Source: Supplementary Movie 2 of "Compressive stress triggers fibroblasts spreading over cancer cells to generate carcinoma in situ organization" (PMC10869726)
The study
The authors grow human colon cancer cells (HT29) together with mouse NIH3T3 fibroblasts inside hollow, permeable, elastic alginate capsules. They use live imaging and mechanical measurements to ask what determines how the two cell types are arranged, and what part physical confinement plays.

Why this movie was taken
It is the confinement-release experiment. A co-culture that had already grown to fill its capsule was freed by dissolving the alginate shell in PBS (5 min), moved to an agarose-coated well and imaged overnight. Only the fibroblasts express GFP; the HT29 cells are unlabelled. Single panel: phase contrast (grey) merged with epifluorescence. The legend calls the fibroblasts green, but the frames show a multicolour scale, apparently GFP intensity from blue (low) through yellow and red to white (high); no colour key is given. Time 0 is capsule dissolution. The clock (hours:min) runs from 00:00 to 15:40, about 10 min per frame. Scale bar 100 µm.

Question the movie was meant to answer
Does the arrangement of fibroblasts relative to cancer cells stay the same or change once confinement is removed, and over what time?

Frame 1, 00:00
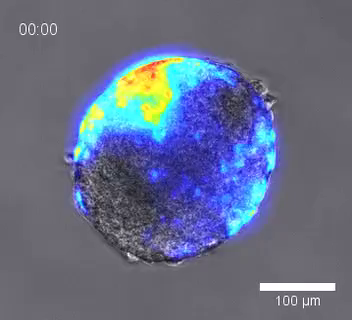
This aggregate mixes two cell types that hold together differently. HT29 colon cancer cells are epithelial and usually bind one another through E-cadherin, while NIH3T3 fibroblasts are mesenchymal, motile and contractile, and pull on neighbours and matrix through actomyosin. In free aggregates of other cell mixtures, differences in adhesion and cortical tension sort the cells, and the more cohesive, higher-tension population tends to end up inside. A filled elastic capsule adds compressive stress and a wall that cells may spread along, so it could hold an arrangement that adhesion and contractility alone would not. Dissolving the shell tests this: a stable arrangement should persist, whereas one held by confinement should rearrange at the speed of cell migration, over hours.

At release, the tissue still has the capsule's imprint, a nearly round, mostly smooth-edged ball about 270 µm across. The fibroblasts lie mainly at the periphery, with GFP strongest in a thick cap on one side and weaker in a patchy layer on the opposite flank. Unlabelled, presumably HT29, tissue fills much of the interior and reaches the surface between them, so the fibroblast shell is incomplete. The faint central signal could be scattered fibroblasts or out-of-focus light from those above and below, since epifluorescence sums through depth.

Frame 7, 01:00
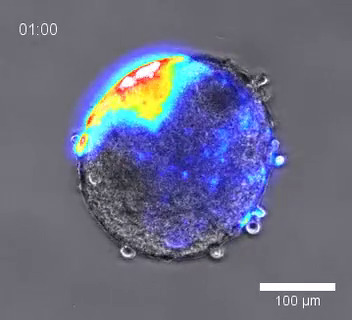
Within an hour of release, the fibroblast layer is already pulling together, so at least part of its peripheral spread seems to have depended on the capsule. For 20 minutes a thin GFP strand links the cap's edge to a stretched fibroblast patch farther along the surface. Between 00:20 and 00:30 this patch jumps about 30 µm toward the cap and rounds up, and by 00:40 it has joined the cap. Unlabelled tissue beside it stays in place, so the cell probably recoiled after losing its hold, rather than crawling; migrating fibroblasts are known to retract their rear abruptly (PMC10881163).

From about 00:40 the cap becomes more compact and its GFP signal rises, while the thinner layer on the opposite flank shrinks to a few spots. Actomyosin contraction probably gathers spread cells into a thicker mass, stacking more GFP in the light path, more plausible in 20–30 minutes than new expression. A focus shift may contribute.

The ball's diameter barely changes, so local rearrangement dominates. Rounded, cell-sized bodies now bead its surface, a few GFP-positive; they may be cells losing adhesion, being extruded or dying.

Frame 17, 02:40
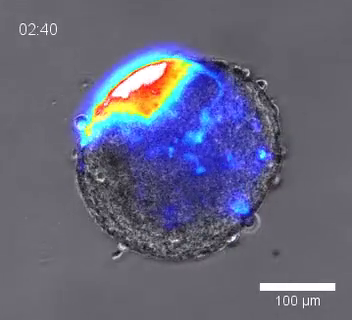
On the flank opposite the cap, the fibroblasts are giving up the surface, an early sign that their peripheral position is not stable without the capsule. Until about 01:30 they lie at the edge as a streak and diffuse patches. By 01:50 these have drawn into compact spots, and by 02:40 the spots sit inside a continuous unlabelled rim roughly one or two cells thick, presumably HT29.

Fibroblast contractility could round up and pull these cells inward while HT29 cells spread over the exposed surface, keeping their epithelial contacts. The movie cannot yet separate these two. The rim widens gradually first where the flank curves toward the cap, from about 5 to 15 µm between 01:50 and 02:30. The spots farther round become covered in one step between 02:30 and 02:40, when the texture of the unlabelled tissue changes too, so part of that step is probably a roll or refocus.

The main cap remains exposed. Its brightest region enlarges overall, though unevenly, and its thin tail shortens, consistent with continued compaction. A large cohesive fibroblast mass probably takes longer to envelop than isolated cells.

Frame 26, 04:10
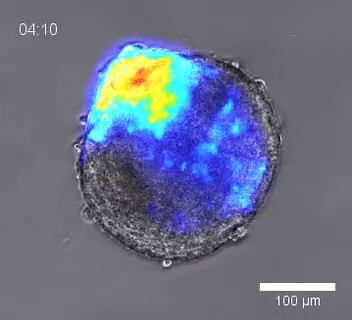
The main fibroblast cap is changing from a surface crescent into a deeper wedge, while the tissue around it loses its capsule-moulded roundness. The cap stays nearly unchanged until 03:20. Within one 10-minute step, by 03:30, its GFP peak drops, lies farther from the edge, and the outline over the cap pushes out. The peak then fades more gradually to 04:10, while moderate GFP spreads slightly wider and deeper and flattened flanks come to meet at a blunt corner over the cap.

Contractile fibroblasts, no longer braced by the wall, could be deforming the tissue and drawing inward. However, the first step is too fast for migration alone, and the unlabelled tissue's texture, interior spots and surface bodies change with it, so a roll or refocus probably explains much of it. The slower change afterwards is better evidence of deformation. GFP is usually too stable for degradation to explain the dimming.

On the opposite flank, the fibroblasts now form a band beneath the unlabelled rim rather than compact spots, so the earlier compaction there was not lasting, or was partly a matter of view. They nevertheless remain covered, whereas envelopment of the main cap is still unproven.

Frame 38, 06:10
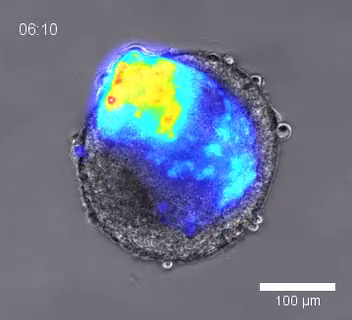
The fibroblasts are consolidating inside the tissue while the unlabelled cells, presumably HT29, take over more of its surface. On the flank opposite the cap, the patchy GFP band fills in steadily into a bright, continuous crescent. The unlabelled rim over it thickens from roughly 20 to 30 µm, with a clear step after 05:50. This supports sorting rather than only a change of view, and suggests the loss of compaction noted at 04:10 was temporary.

The rim also extends toward the cap's edge, and on the other side the cap's tail withdraws from the surface, so the exposed fibroblast front narrows. Fibroblast cohesion and contraction could draw these cells together while HT29 cells spread over the vacated surface. HT29 division is unlikely to explain much in two hours, and overall diameter hardly changes.

The cap still bulges at the surface, and GFP peaks reappear near its edge from 04:50, which weakens the idea that it is steadily sinking inward. A small GFP-positive body beside the cap from 05:50 may be a shed or left-behind fibroblast.

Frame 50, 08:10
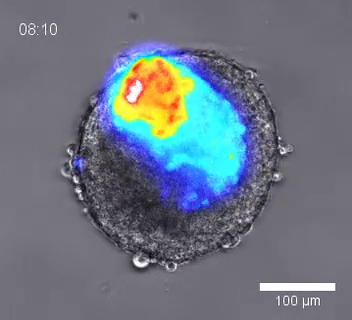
The fibroblasts are merging into one compact mass while the unlabelled cells, presumably HT29, close around it. The GFP gap between the cap and the buried crescent fills steadily, fastest after about 07:10, until they form a continuous domain. That domain shrinks in outline as its signal rises, with a growing peak in the cap, which fits cells packing closer or stacking in depth. A brighter exposure alone would enlarge the apparent area, and the small GFP-positive body on the flank stays weak.

The unlabelled rim over the former crescent thickens from about 25 to 40 µm, and more at the crescent's far end. The cap's flank also pulls off the surface, leaving unlabelled tissue outside it. With overall diameter unchanged, the two populations are probably exchanging places, driven by fibroblast cohesion and contraction and HT29 spreading.

The cap's bulge is flattening and the aggregate rounding up, as expected if tissue surface tension now sets its shape. Weak GFP still reaches the surface there, so envelopment remains incomplete.

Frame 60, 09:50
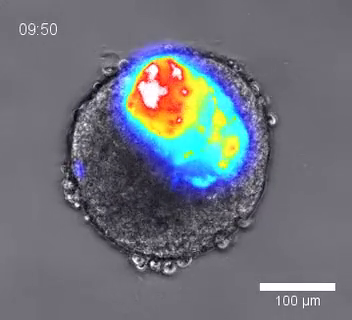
The fibroblasts keep compacting into one ovoid mass as the unlabelled tissue, presumably HT29, wraps further around the cap. The domain's outline shrinks modestly while its GFP rises: the cap's peak grows and gains neighbouring peaks from about 09:00, and new ones appear in the former crescent. The end farthest from the cap retracts, leaving unlabelled tissue behind. This fits contractile fibroblasts packing or stacking in depth. Greater GFP per cell cannot be excluded, but would not by itself shrink the outline.

Unlabelled tissue now separates more of the cap's flank from the surface, and the cap's bulge has almost merged into a rounder contour. However, the rim over the former crescent thins from about 40 to 28 µm, so the fibroblast mass has partly shifted sideways, or the aggregate has rolled, rather than gaining cover evenly. Weak GFP still reaches the cap's outer edge, where a thin covering and out-of-focus light look alike.

The small GFP-positive body now lies just inside the outline, favouring a left-behind fibroblast over a shed one.

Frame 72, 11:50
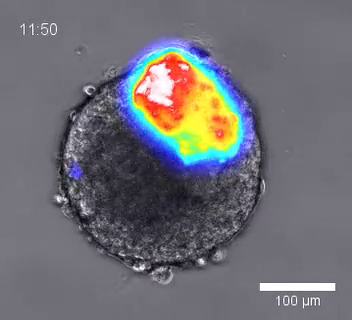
The fibroblasts go on condensing into a shorter, denser mass, but its envelopment by the unlabelled cells, presumably HT29, does not advance. Until 11:30 the change is gradual: GFP rises along the former crescent and scattered peaks in the cap join up, while the end farthest from the cap draws back and unlabelled tissue occupies the space. The domain shortens from roughly 175 to 155 µm, which fits contractile fibroblasts packing and stacking under tension.

Between 11:30 and 11:50 the aggregate changes faster. The cap bulges again, with a shoulder where it meets the unlabelled tissue, so the rounding reported at 09:50 was not lasting. The rim over the former crescent also thins, from nearly 30 to about 20 µm, so cover there is being lost rather than gained. Surface bodies and tissue texture change at the same time, so a roll or refocus probably contributes.

Fibroblast cohesion thus looks robust, whereas the mass remains off-centre. HT29 cells may only partly wrap it, or complete covering may be slower. The small GFP-positive body on the flank beside the cap is now about 75 µm from the mass, which has drawn away from it.

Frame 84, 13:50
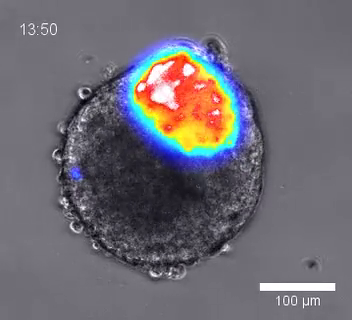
The fibroblasts are evening out into one more rounded mass, as the former cap and former crescent become harder to tell apart. The GFP dip that marked their junction fills in, mostly after 12:10, and small, roughly cell-sized peaks strengthen across the former crescent from about 12:20. The end deepest in the aggregate retracts, shortening the domain from about 155 to 145 µm. A smaller outline with more signal inside again fits cohesive, contractile cells packing or stacking. The whole mass dims at 13:20 and again at 13:40, each time recovering within 10 minutes, too quick for a change in the cells' GFP and probably a focus or illumination effect; the steady shortening is the safer sign.

Envelopment remains incomplete. The unlabelled rim, presumably HT29, over the former crescent widens only slightly, while the cap still bulges with weak GFP at its surface. The bulge's persistence suggests it is a real shape rather than a passing roll, perhaps because interfacial tensions favour partial engulfment.

An unlabelled body grows more prominent beside the cap, perhaps an extruded cell or cluster. The separate fibroblast signal on the far flank stays put.

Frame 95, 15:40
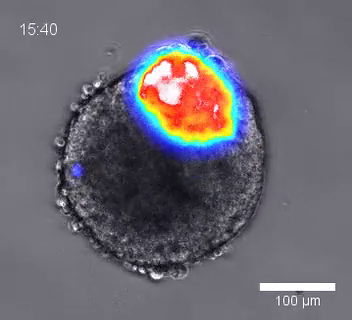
The fibroblasts are still condensing, but the mass now shortens only slowly, from about 145 to 140 µm, spread over the interval. Its bright cap peaks dim until about 14:20, then recover and begin to join. After 14:40 GFP also rises across the deep end, while that end draws back slightly toward the cap. Retraction with rising signal again suggests contractile, cohesive cells packing or stacking, now close to a limit.

Envelopment does not advance. The cap still bulges with GFP at its surface, and the unlabelled rim, presumably HT29, over the former crescent keeps its thickness. The separate fibroblast signal remains in place.

Over nearly 16 hours, the patchy peripheral fibroblasts have become one compact, off-centre mass, while the aggregate keeps its width and lengthens by about a tenth along the axis through the bulge. Their arrangement does not persist after release. Confinement probably helped keep them spread: in companion movies of other aggregates kept in capsules, fibroblasts move the opposite way, from a mass at one pole into a thin layer around the HT29 tissue. The partial engulfment may be an equilibrium or a slow intermediate; the recording ends while slow compaction continues.

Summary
HT29 cells are epithelial, and E-cadherin loss impairs their spheroid formation (PMC5773514); fibroblasts are motile and contractile. In free aggregates, such differences can sort cells over hours. At release (00:00), fibroblasts form a thick cap and patchy layers at the periphery. By 00:30 a stretched patch has recoiled about 30 µm toward the cap, by 01:00 the cap is compacting, and by 02:40 unlabelled tissue, presumably HT29, covers most of the opposite flank. From 04:10 to 06:10 fibroblasts beneath this rim gather into a crescent, which joins the cap by 08:10. The joined domain then shortens, from about 175 to 155 µm between 09:50 and 11:50 and to 140 µm by 15:40, while its GFP signal rises. Contractile fibroblasts probably pack or stack while HT29 cells spread over vacated surface; abrupt rolls or refocusing blur some steps, notably at 02:40, 03:30 and 11:50. Cover over the former crescent peaks near 08:10 at roughly 40 µm, then thins to 20–30 µm. The final mass is compact and off-centre, with weak GFP reaching the surface. The aggregate's width stays near 265 µm, but its axis through the bulge ends about a tenth longer.

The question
The arrangement changes, and the movie shows this clearly. Fibroblasts spread along the periphery at 00:00 are off the surface of most of the opposite flank by 02:40, form one continuous domain by 08:10, and become a compact mass by 11:50 to 15:40. Change begins within an hour, and most of the reorganisation takes about 8 to 12 hours.

The populations do not visibly invert. Strong GFP finally sits inside the outline, but a thin HT29 covering and out-of-focus glow look alike over the bulge, and slow compaction is still continuing. In companion movies of other aggregates kept in capsules, the direction is opposite: fibroblasts start as a mass at one pole and thin out along the periphery, in one case from about a third to four fifths of the perimeter over 67 hours. Release therefore seems to take the tissue back toward that polar arrangement. This supports a role for confinement, but one released aggregate, without a capsule control given the same treatment, cannot prove it; PBS exposure and the new substrate also changed.

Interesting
1. The fibroblasts remain off-centre and bulging from 11:50 to 15:40. Interfacial tensions may favour partial engulfment, or envelopment may be slow. In other fibroblast–cancer spheroids, epithelial-like tumour cells tend to have fibroblasts at their core, though a dumbbell-like pairing also occurs (PMC13684131). The shape is fairly certain, the cause is not. Longer 3D imaging, with labelled HT29 and myosin or E-cadherin inhibition, would test this.

2. A small GFP-positive body, probably a fibroblast, is left on the flank as the cap's tail withdraws, and stays apart from about 05:50 to the end. It starts within about 10 µm of the domain's edge and ends about 80 µm away, mainly because the mass retreats, so starting close was not enough; losing contact may be what strands a cell. I am confident that it stays separate in this view, but not that it is viable. Single-cell tracking with a death dye, at varied fibroblast densities, would help.

3. Rounded bodies appear by 01:00 and later line mainly the unlabelled surface. They could be cells extruded or dying, or loosened once the wall is gone. Their accumulation is clear, their identity is not. Caspase and membrane-integrity dyes, HT29 labelling and encapsulated controls given the same PBS treatment without shell dissolution would distinguish these.

